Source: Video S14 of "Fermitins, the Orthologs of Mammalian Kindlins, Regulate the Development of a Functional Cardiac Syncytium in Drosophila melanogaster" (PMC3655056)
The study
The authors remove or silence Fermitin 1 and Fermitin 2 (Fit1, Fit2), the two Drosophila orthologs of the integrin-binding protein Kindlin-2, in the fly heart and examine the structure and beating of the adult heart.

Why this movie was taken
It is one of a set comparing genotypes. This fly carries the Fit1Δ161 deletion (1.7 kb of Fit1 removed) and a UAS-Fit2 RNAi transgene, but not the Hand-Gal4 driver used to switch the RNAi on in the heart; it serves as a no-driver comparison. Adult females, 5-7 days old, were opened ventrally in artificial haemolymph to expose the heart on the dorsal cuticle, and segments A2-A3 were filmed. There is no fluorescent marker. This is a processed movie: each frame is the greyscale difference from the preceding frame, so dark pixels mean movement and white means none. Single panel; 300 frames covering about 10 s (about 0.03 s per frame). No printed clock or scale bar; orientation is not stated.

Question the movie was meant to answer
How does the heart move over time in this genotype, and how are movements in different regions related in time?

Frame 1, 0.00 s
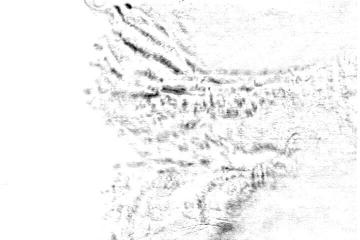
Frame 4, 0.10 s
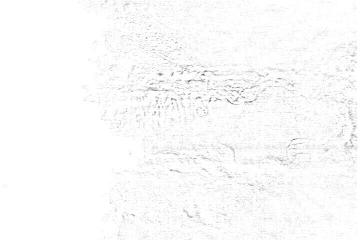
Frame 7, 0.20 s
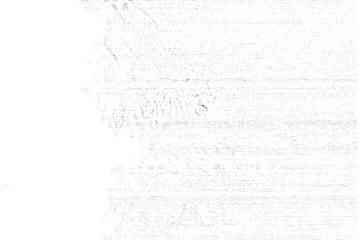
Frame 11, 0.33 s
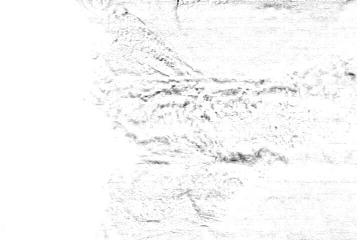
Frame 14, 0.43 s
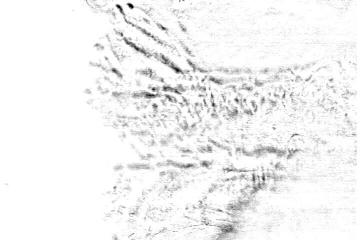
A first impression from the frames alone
The round body moves lengthwise during relaxation on a different path from its inward contraction path. Across the sampled beats the round body moves mainly across the tube, toward the lumen, during contraction (0.20, 0.27, 0.33, 1.14 s). At turnaround it sits deep and near its resting lengthwise position (0.84, 2.84, 5.99, 8.56 s). Early in relaxation it appears displaced toward the leading end (3.78, 6.92, 9.00 s), and by mid-relaxation it is about one to one and a half body diameters away (2.54, 7.42 s). It is on its way back at 6.56 s and home late in relaxation or at rest (0.10, 4.85, 2.27 s). The neighbouring granular oval seems to move mostly transversely (5.65, 2.54, 3.41, 8.56 s). A simple narrowing and passive reopening would retrace one path, so this suggests lengthwise shear. Possible causes are an unfilmed neighbouring segment in another phase, longitudinal muscle, or haemolymph flow acting on a loosely tethered haemocyte or droplet. The path is stitched together from different beats, and blending of two frames in each difference image limits precision.

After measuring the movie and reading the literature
A round heart-wall body loops once per beat
In one fly heart, a small round body is carried straight inward as the tube squeezes, then shifts about two body-widths lengthwise as the tube starts to refill and returns by a different route, while nearby tissue goes in and out along nearly one path.

What could not be tested comes first. There is no flow tracer, label or depth series, so the cause and the identity of the body are unknown. The loop did not repeat in the two other hearts where a similar body could be followed (0 of 2, a check, by eye).

What is seen is one body in one heart. Video S14 shows change and not position, so the same recording was examined in brightfield, S13; the two match frame for frame. The round body is real there: a ring at rest, a dark disc when the heart is squeezed. Interleaving 23 beats gives one finely sampled beat.

The body steps about five pixels right at onset, then goes almost straight into the tube (x 205 to 203, y 112 to 124). At turnaround it slides left at constant depth, to x 193, then on to about 183, before moving outward and back home. The lengthwise gap is 9.6 +/- 1.5 pixels at turnaround (17 of 17 scorable beats) and 20.1 +/- 1.2 pixels in mid-relaxation (21 of 21). The observation is confirmed.

There are weak points. Search windows were chosen after seeing the data. From phase 2.9 to 5.4 the body overlaps dark fibres, two dark patches can be seen together, and its course rests partly on the S14 disc. A template matcher lost it there and gave small offsets the other way at low match quality. A switch between two objects is kept at about one in ten.

The reader suggested lengthwise shear, from a neighbouring segment, muscle or flow. General shear is disfavoured: at turnaround the oval, fibres and walls shift only 0 to 2 pixels. Later matches are weaker, at 0 to 3 pixels. A local push or swing fits better. The slide begins as the walls stop closing, and a wedge resembling an inflow opening appears beside the body in relaxation (by eye). An ostial lip, or something attached to it, moved as filling starts is therefore the best reading, at about even odds; a tethered cell or droplet elsewhere is the main rival.

The source paper measures quadrant synchrony, M-modes and diameters (Fig 6; Fig 4; text) and does not mention this path. The nearest opened paper describes phase-linked valve movement in cockroach (PMC7603477). What is left as new is a measured path in a single fly heart, with no link to genotype shown. It is a modest case of an expected kind of motion.

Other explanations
(a) Bulk lengthwise shear, neighbouring segment or longitudinal muscle (about 0.1): neighbours should move too; at turnaround they show 0-2 px. A separate deeper sliding layer is not excluded, and neighbour matches are weak after phase 4.
(b) Tethered haemocyte or droplet, not at an ostium, moved by flow (about 0.25): fits jump and locality; it returns to one rest place, so must be attached. Not separable from the favoured reading without label or tracer.
(c) Identity switch between two objects (about 0.1): for it, the body merges with dark fibres from 2.9 to 5.4, two dark patches are visible together around 2.7-2.9 and again around 4.0-5.0, and the S14 patch is double at about 5.0. Against it, centroids pass 203 -> 200 -> 195 -> 193 -> 188 -> 183 in phase order, and a disc of similar size recurs in S14.
(d) Focus, refraction or frame blending (about 0.05): blending can double or smear a fast step, as at 2.7-2.9, but not hold a displacement for several frames; focus would not shift one body by 10-20 px among neighbours shifted by 0-3.
A Fermitin effect cannot be tested from one heart; the paper reports normal function in this genotype.

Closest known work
Nearest opened: PMC7603477 (passages), cockroach video relating intracardiac valve movement to systole, diastole and flow; it states that fly and cockroach ostia are lateral and end in vertical slits forming functional valves. Same: valve-like part moving with phase. Different: species, valve type, no path of one body. Left as new: the measured open path of one body in one adult fly heart.
PMC11925464 (passages): larval fly valve cells are roundish in diastole and elongated in systole; haemolymph enters by ostia in diastole. Different: larval intracardiac valve, shape change, no lengthwise loop.
PMC6121077 (passages): mosquito haemocytes associate with ostia; fly conical-chamber ostia described. Different: location, not movement.
PMC5044875 and PMC10130661 (passages): reviews of fly ostia as inflow tracts; no motion path in the passages returned.
Not available to read: Wasserthal 2007 (J Exp Biol) on fly ostial valves, cited in these papers and the likeliest place for an earlier description.

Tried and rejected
Optical flow lost the body at its jump. The first template match was contaminated by fixed dust; with dust masked it still under-read oval depth and lost the body, giving right-going offsets of 1-4 px in relaxation at match 0.65-0.73, which do not support the leftward path and were set aside because they fall below the tracker's good range and disagree with the images. An earlier unmasked match gave -9 px lengthwise with an implausible -15 px depth. Rest centroid rejected as biased. S11 and S5 judged by eye, without a calibrated tracker. No scale bar, so no micrometres. Anterior not established; 'leading' means image left.

